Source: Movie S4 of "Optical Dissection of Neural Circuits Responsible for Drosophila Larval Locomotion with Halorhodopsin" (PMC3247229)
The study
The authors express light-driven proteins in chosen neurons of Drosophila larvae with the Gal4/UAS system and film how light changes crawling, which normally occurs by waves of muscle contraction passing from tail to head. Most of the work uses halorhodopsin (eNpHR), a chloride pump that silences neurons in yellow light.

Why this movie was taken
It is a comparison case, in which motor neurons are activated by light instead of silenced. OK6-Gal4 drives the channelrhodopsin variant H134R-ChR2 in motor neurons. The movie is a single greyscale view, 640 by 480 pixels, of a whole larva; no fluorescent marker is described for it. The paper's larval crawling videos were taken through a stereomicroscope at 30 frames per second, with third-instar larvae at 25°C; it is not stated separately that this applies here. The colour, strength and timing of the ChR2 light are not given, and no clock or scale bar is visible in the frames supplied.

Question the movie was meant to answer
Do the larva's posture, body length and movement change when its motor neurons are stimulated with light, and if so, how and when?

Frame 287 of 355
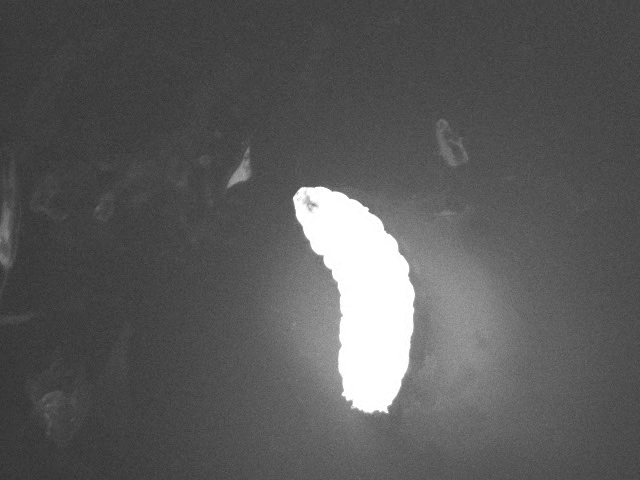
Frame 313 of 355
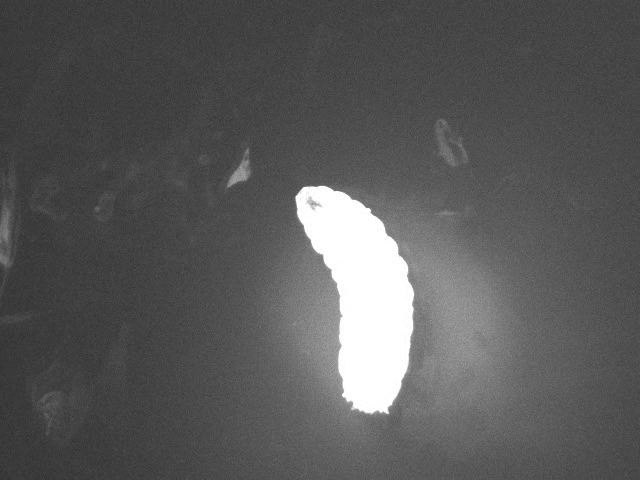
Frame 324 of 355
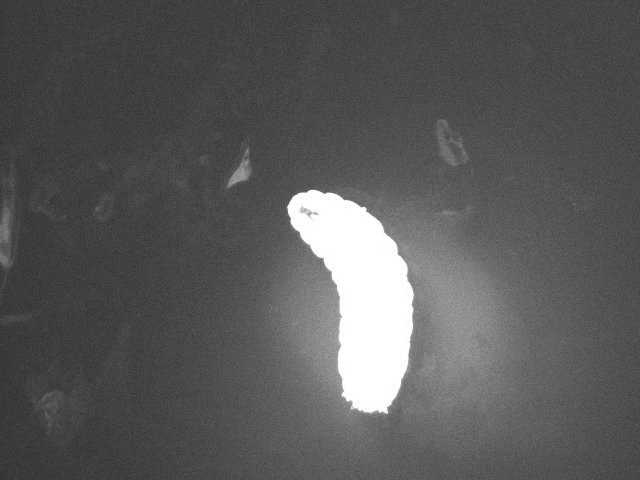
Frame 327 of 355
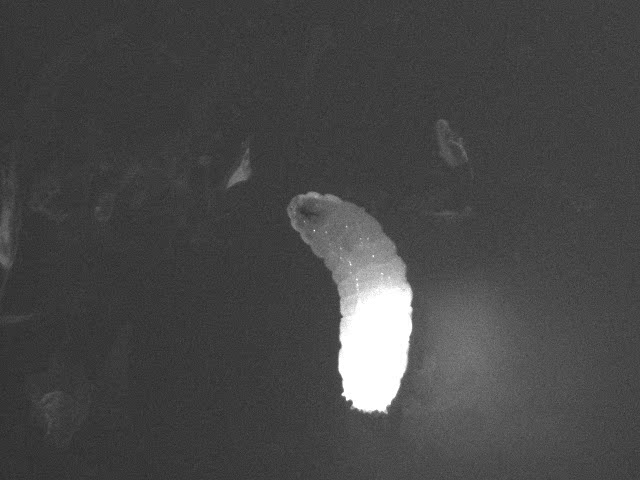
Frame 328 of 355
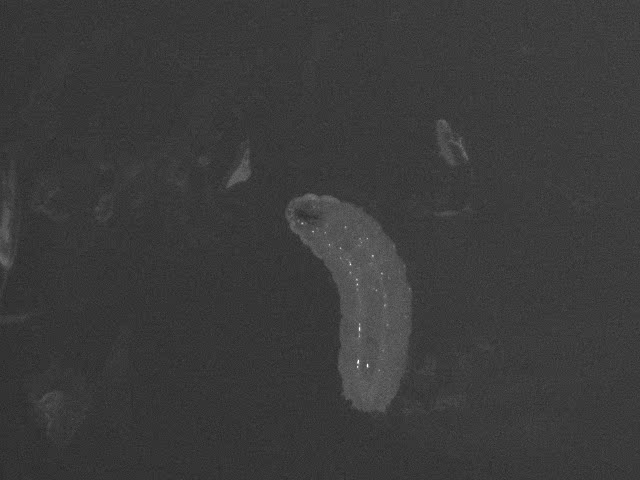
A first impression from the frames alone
The head steers and the mouthparts change shape under unbroken light, while the trunk stays locked. Seen: after about 2.5 s of hold, the head swings toward the inner side by roughly five percent of body length and its tip becomes rounder. The dark mouthparts change from a star-like to a more elongated mark, apparently from about frames 313-314, at or just before the visible swing. Tail, trunk width and midline length barely change, and the glow beside the trunk does not move until the light leaves at frame 325. Established: steady ChR2 drive shared by all motor neurons should not create a new left-right difference late in the pulse. Inference: central steering may still reach head and thoracic muscles, or drive may be weaker in front, or outer-side synapses or muscles may tire. The larva may therefore be only partly overridden, with trunk stride and head steering separable.

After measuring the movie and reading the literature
Larva's head turns before the light leaves
In the one fly larva filmed with light-driven motor neurons, the head end drifted straighter for about two seconds, then turned back toward its earlier bend about a third of a second before the light began to leave, while the rear of the body stayed short and nearly still; the cause was not tested.

The tests that would settle the cause could not be run: there is one ChR2 movie, one larva and one event, with no larva lacking ChR2, no unsaturated view of the head and no block of central input. What follows separates what is seen from what is guessed.

Seen. The larva shortens as light sweeps over it. Its head then drifts away from the earlier bend until about frame 300, reverses slowly near 301-303, and turns fast from 315-316. By 324 the mouth mark has moved 12.7 px, about 5% of body length, and the head has turned about 6 degrees. From 313 to 322, before any light change, the mark moves 8.9 px, more than in all 64 earlier windows of equal length, whose maximum was 7.0 at the start of the hold. The mouth mark rotates about 25 degrees and lengthens. Tail, trunk width and trunk angle barely change, and the outline changes seven times more in front. Debris and glow stay put; background light first dips at 324. So the fast turn starts about 0.3 s before light-off at the assumed playback rate.

Corrections to the first reading. The head was never still beforehand. The mouthparts lead the fast phase but not the slow reversal, and had changed shape earlier without a swing. The trunk is not fully locked, since its scallops shallow slowly.

Guessed. The turn heads for the side the larva was bending toward before the light and runs on after it into a deep bend. That fits a resumed central turn; turns are known to begin in the thorax, and light arrived at the front last. Uneven fatigue or channel desensitisation could also let the head fall back: the reversal is gradual at first, the scallops loosen, and fold spacing does not decide. I put the central turn at 0.5.

Comparison. In three silencing movies the head is still while silencing holds (at most 0.21 px). In one, S2, movement returns under unbroken light with the head leading, though the middle moves too. This shows a head-led release, but from silencing, not activation.

The paper describes S4 only as accordion-like contraction, and Figures 1-3 show no ChR2 data. The nearest paper opened, PMC4971487, reports contraction sustained through 5 s pulses by head-tail distance, with no head turn in the passages read. The earlier ChR2 work cited by the paper was not read. What remains is one small turn in one larva, probably a new case of known front-rear differences.

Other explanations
1. Unequal fatigue, transmitter depression or ChR2 desensitisation at the front, with no new central command: 0.32. For: slow scallop loss, slow reversal from 301. Against: abrupt fast phase and simultaneous mouthpart change, neither decisive.
2. Passive elastic or frictional release on the agar: 0.10. For: continuous creep. Against: motion speeds up, reverses, and runs past the pre-light bend after the light.
3. Light at the head already weakening: 0.06. Against: background flat to about 1% until 323, glow fixed, mark not enlarging. Saturation prevents exclusion.
4. Dish movement or decoding artefact: 0.02. Debris fixed to about 0.2 px; copies cannot make motion.
Blue-light avoidance would be a reason for the central turn, so it sits inside the best explanation. The paper says larvae avoid blue light, but the S4 lamp colour is not given and there is no control larva.

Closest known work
Nearest opened: PMC4971487 (passages read). Same: third-instar larvae, ChR2(H134R) in motor neurons, 5 s pulses, contraction sustained under a blue LED. Differs: scores head-tail distance; the passages read describe no head turn during the pulse. Left as new: one head turn late in a pulse with the rear still contracted.

PMC13183466 (passages read): "immediate and sustained" contraction in OK371>ChR2 larvae, scored by perimeter; no head turn in the passages read.
PMC7572528 (passages read): OK6>CsChrimson and ChR2-XXL, contraction disturbs crawling; curled C-shape is from muscle activation.
PMC4446794 (passages read): turns start in thorax, crawling waves in abdomen. The known principle; no ChR2 tetanus.
PMC9018013 (passages read): brain plus thorax preparations make asymmetric activity read as fictive head sweeps; isolated nervous system.
PMC5507455 (passages read): head casts in blue-light avoidance; no motor neuron activation.
PMC6029800: search abstract only, not opened.
Not read: the source paper's reference 17 on ChR2 contraction. PMC2694103, an id recalled from memory, was not in the collection. Absence from print is therefore not established.

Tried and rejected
Dish or glow movement: rejected. Light falling before the swing: not seen in background or mouth mark, but not excluded on the saturated body. Copied frames: present, do not explain motion. Inner pull against outer release from fold spacing: undecided; some fold points jumped or were lost. Pre-light midline lengths and the midline after frame 339 were unreliable, so contraction size is not reported; post-light angles are approximate after frame 339, but the bend is plain by eye. Head-only movement in S2: rejected; at frame 711 head 8.0, middle 4.4, tail 1.4 grey levels, so head-led. The S2 release also served as positive control for the head-shift measure.

